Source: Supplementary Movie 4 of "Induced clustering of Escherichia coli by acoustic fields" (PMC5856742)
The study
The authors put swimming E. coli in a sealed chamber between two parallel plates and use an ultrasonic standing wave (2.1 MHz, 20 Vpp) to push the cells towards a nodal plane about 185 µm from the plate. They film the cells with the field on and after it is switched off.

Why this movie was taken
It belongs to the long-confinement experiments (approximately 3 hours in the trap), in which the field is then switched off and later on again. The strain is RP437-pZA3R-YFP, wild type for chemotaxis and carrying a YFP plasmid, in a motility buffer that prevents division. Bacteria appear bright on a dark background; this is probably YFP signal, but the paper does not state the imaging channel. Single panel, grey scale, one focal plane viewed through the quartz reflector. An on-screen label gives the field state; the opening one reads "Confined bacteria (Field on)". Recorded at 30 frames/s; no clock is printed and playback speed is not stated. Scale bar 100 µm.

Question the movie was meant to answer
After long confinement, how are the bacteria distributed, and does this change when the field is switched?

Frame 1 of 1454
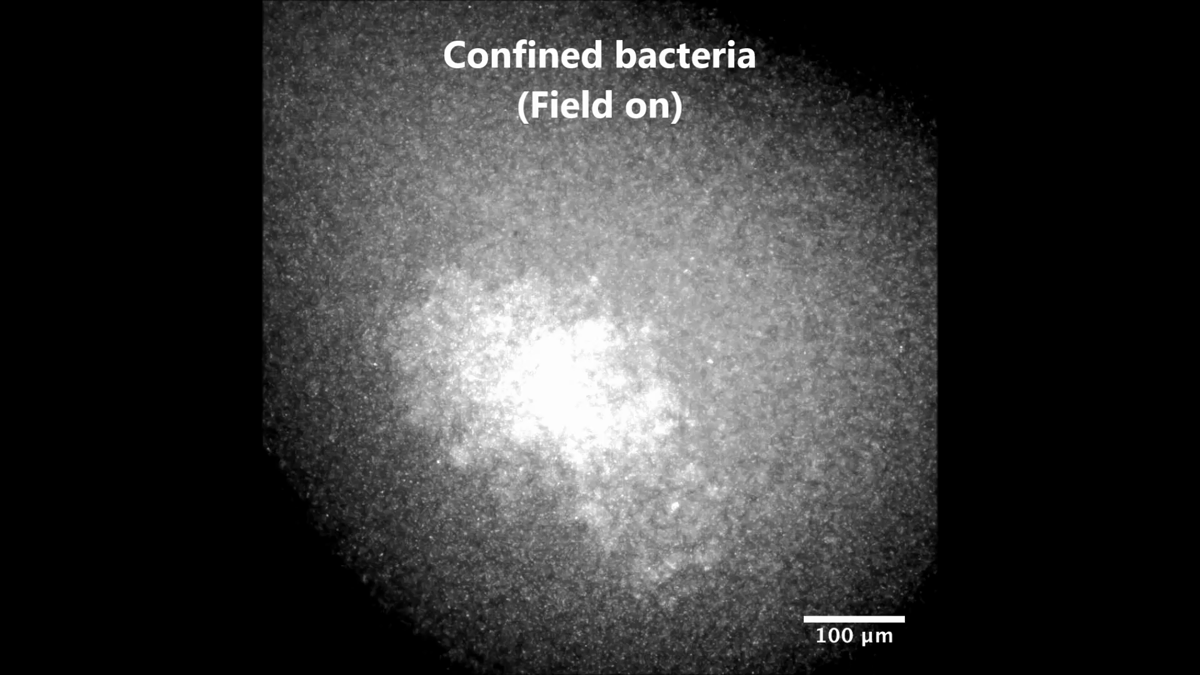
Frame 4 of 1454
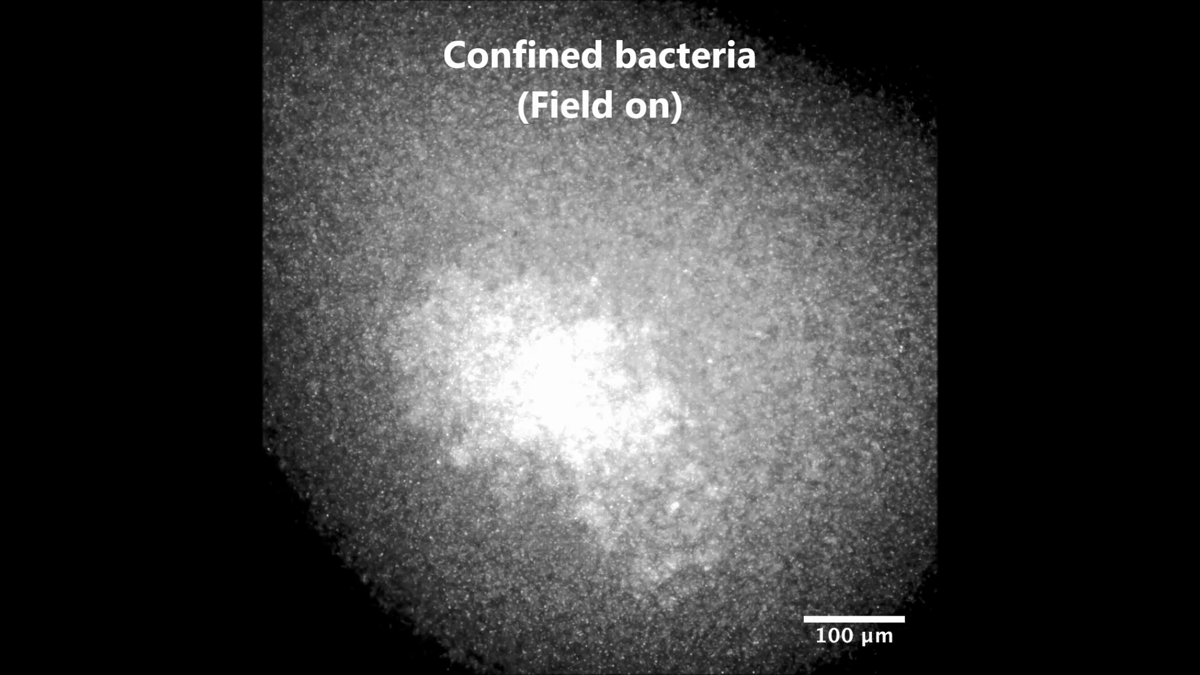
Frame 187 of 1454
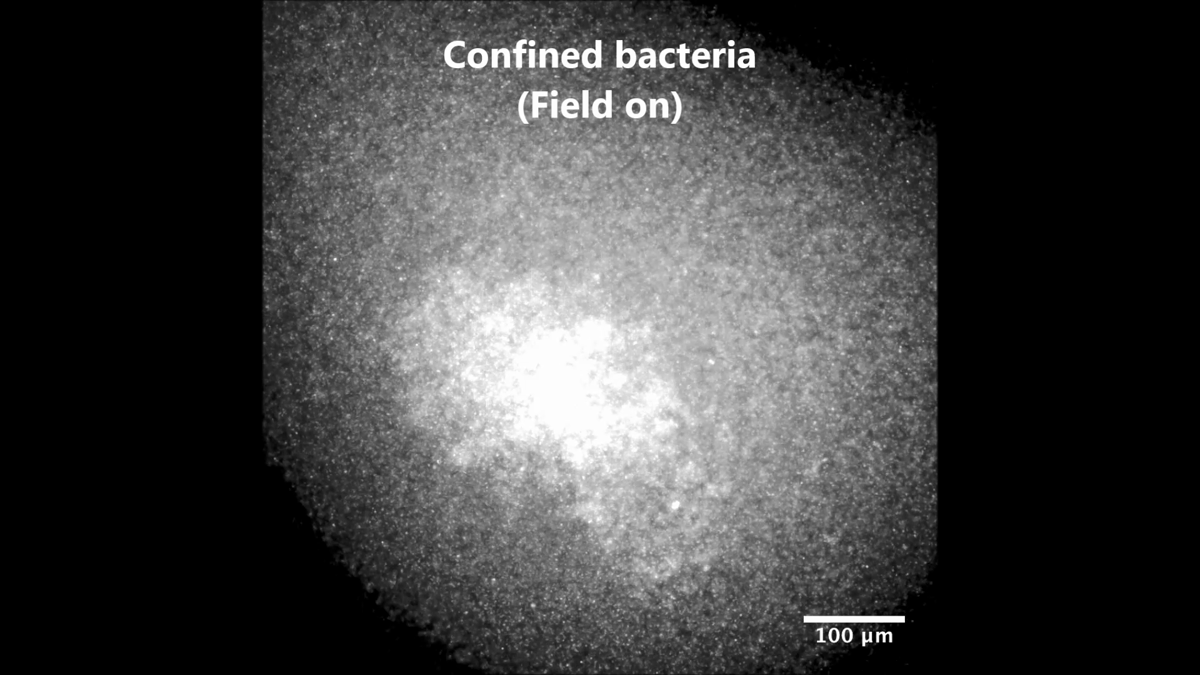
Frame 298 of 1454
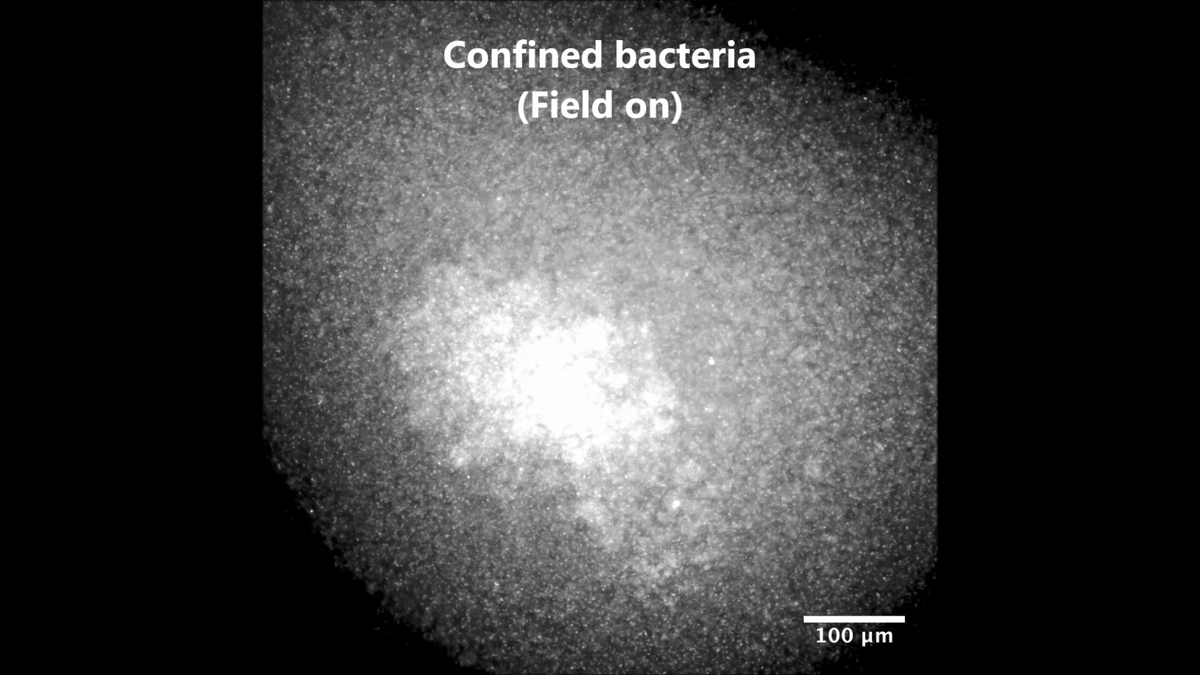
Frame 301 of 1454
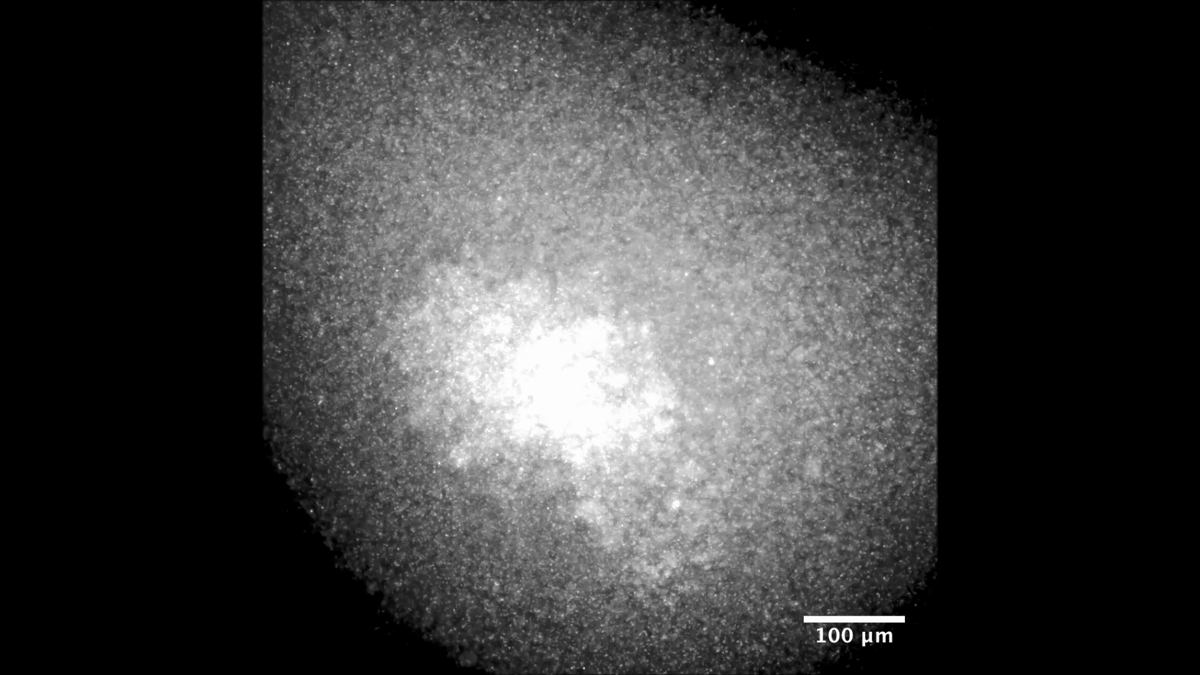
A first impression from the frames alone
The aggregate recovers its fine lobes after sinking and being driven back. The aggregate loses all resolved detail during release, is hauled back with flow far faster than swimming, and is carried about 75-80 µm within the plane. Yet the final core again shows the same main lobes, a matching small clump at its margin and a tail on the same side. Swimmers exchanging places should erase features of 10-30 µm. Either cells cohere (adhesion, extracellular material, jamming), or slow viscous flow carries non-motile neighbours out and back almost reversibly. A fixed lateral acoustic landscape could restore the overall position, but is less likely to restore such small lobes. Long confinement may therefore turn a reversible trap pattern into a persisting structure.

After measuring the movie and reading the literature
Long-trapped bacterial clump returns with its structure intact
In one filmed clump of E. coli held about three hours in a sound trap, most of the dense part came back with its internal pattern unchanged down to a few micrometres after it sank with the sound off and was driven back, so it probably travelled as one piece and not as separate cells gathered again.

What could not be tested comes first. There is one aggregate and one release. No other movie switches the field back on, and there is no bead, mutant or enzyme control. The identity of the returning structure can be measured; what holds it together, and whether three hours of trapping caused it, cannot.

Before release the clump has a bright core, lobes, a small clump at its lower-left margin and a tail. With the field off it sinks out of focus and all texture is lost (correlation 0.11 at frame 883). When the field returns it is refocused within about nine frames, about 80 µm from its old site. There, 20 of 30 core patches match the original above the 99th percentile of chance and share one motion; at the end it is again 20 of 30. A control without release gives 23 of 30, and 20 of those 23 readable patches survive each comparison. At the old position in the laboratory frame the correlation is nil (0.02 and -0.05), so a fixed acoustic landscape did not rebuild the lobes. Selected patches fit a 3.7 degree rotation with under 0.5% strain and 1.2 µm residual, and the match runs from features of a few micrometres (0.44, chance maximum 0.04) to tens of micrometres (0.89).

Some results cut the other way. The tail is mostly not recovered (2 of 8 patches on return, 4 of 12 at the end, against 10 of 12 in the control). Three of 23 readable core patches are lost. The bright centre is saturated and unread. Core area is 5% larger on return before it goes back, which could be elasticity or re-compression by the trap. Background texture is replaced, but it also decays with the field on, so that does not exclude reversible flow by itself.

The best reading is that the core and lobes are cohesive (about 0.75). Jamming without adhesion is not excluded. The three shorter-trap clusters hold no fine texture beyond 30 frames even with the field on and spread on release, but they differ in density and motility as well as trap time.

The source paper already says that the dense region does not disperse, sinks and is recovered, and attributes this to entanglement. None of its five figures analyses this movie. Takatori et al. saw the opposite with synthetic swimmers, whose crystal explodes on release. What remains new is the fine-scale identity, near-rigid motion and exclusion of a landscape: real, but mainly support for the authors' own claim.

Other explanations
1. Fixed acoustic landscape rebuilds the lobes (about 0.02). For: the aggregate ends near its old place. Against: 0.02 and -0.05 median correlation at the old lab position, 20 of 30 core patches matched at about 80 µm away, final rotation 3.7 degrees. It can explain the rough position only.
2. Near-reversible viscous carriage of unbound non-motile cells (about 0.08). For: Stokes flow, short release, smooth deformation. Against: sinking (about 540 frames) and return (within about 9 frames) are driven differently; neighbouring material is torn into bands; diffusion should blur fine detail. Not cleanly tested: background also loses texture with the field on (0.34 at 282 frames; 32 of 78 patches), so its loss is weak evidence.
3. Jamming without adhesion (about 0.14). For: the paper calls cluster centres jammed; part of the tail came apart. Against: no confining force acts during release. Not excluded by the movie.
4. Artefact: static dirt, label, repeated or reversed frames, scaling (about 0.01). Against: no repeated frames; static dirt would match at zero shift and does not.

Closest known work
PMC5856742 (source, opened): nearest known; same movie and same conclusion, that the long-trapped cluster persists and is recovered. Left as new: fine-scale identity in 20 of 23 readable core patches, near-rigid motion, exclusion of a fixed landscape, partial loss of the tail.
PMC4792924 (opened, passages), Takatori et al.: Janus swimmers crystallize in an acoustic trap and the crystal 'explodes' when it is turned off; same release test, opposite result, synthetic particles.
PMC5056481 (opened, passages): E. coli autoaggregation needs Ag43, motility and chemotaxis; a candidate glue, but no trap, and strain and medium differ.
PMC9966259 (not opened, abstract opening): extracellular DNA stabilises B. subtilis aggregates in suspension and DNase disperses them.
PMC8052426 (keyword search without a match; abstract opening): stem cells form spheroids in acoustic levitation.
Searches in checks found no paper that registers a bacterial aggregate before and after acoustic release.

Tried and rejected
Whole-region correlation without rotation (0.15-0.21 at the end) understates the match because of the 3.7 degree rotation. A brightness cut that included the veil gave 30-36% of patches; replaced by the region counts in a check, with both reported. Background loss as proof against reversible flow was dropped, since it decays with the field on too. Average D (frames 940-970) is motion-blurred. Checks failed (missing frame number; print error) and a check printed no numbers; they were redone in checks. Shift (-51,0) in the bg_top box is the caption. Swimming speeds were not compared because playback speed is not stated.

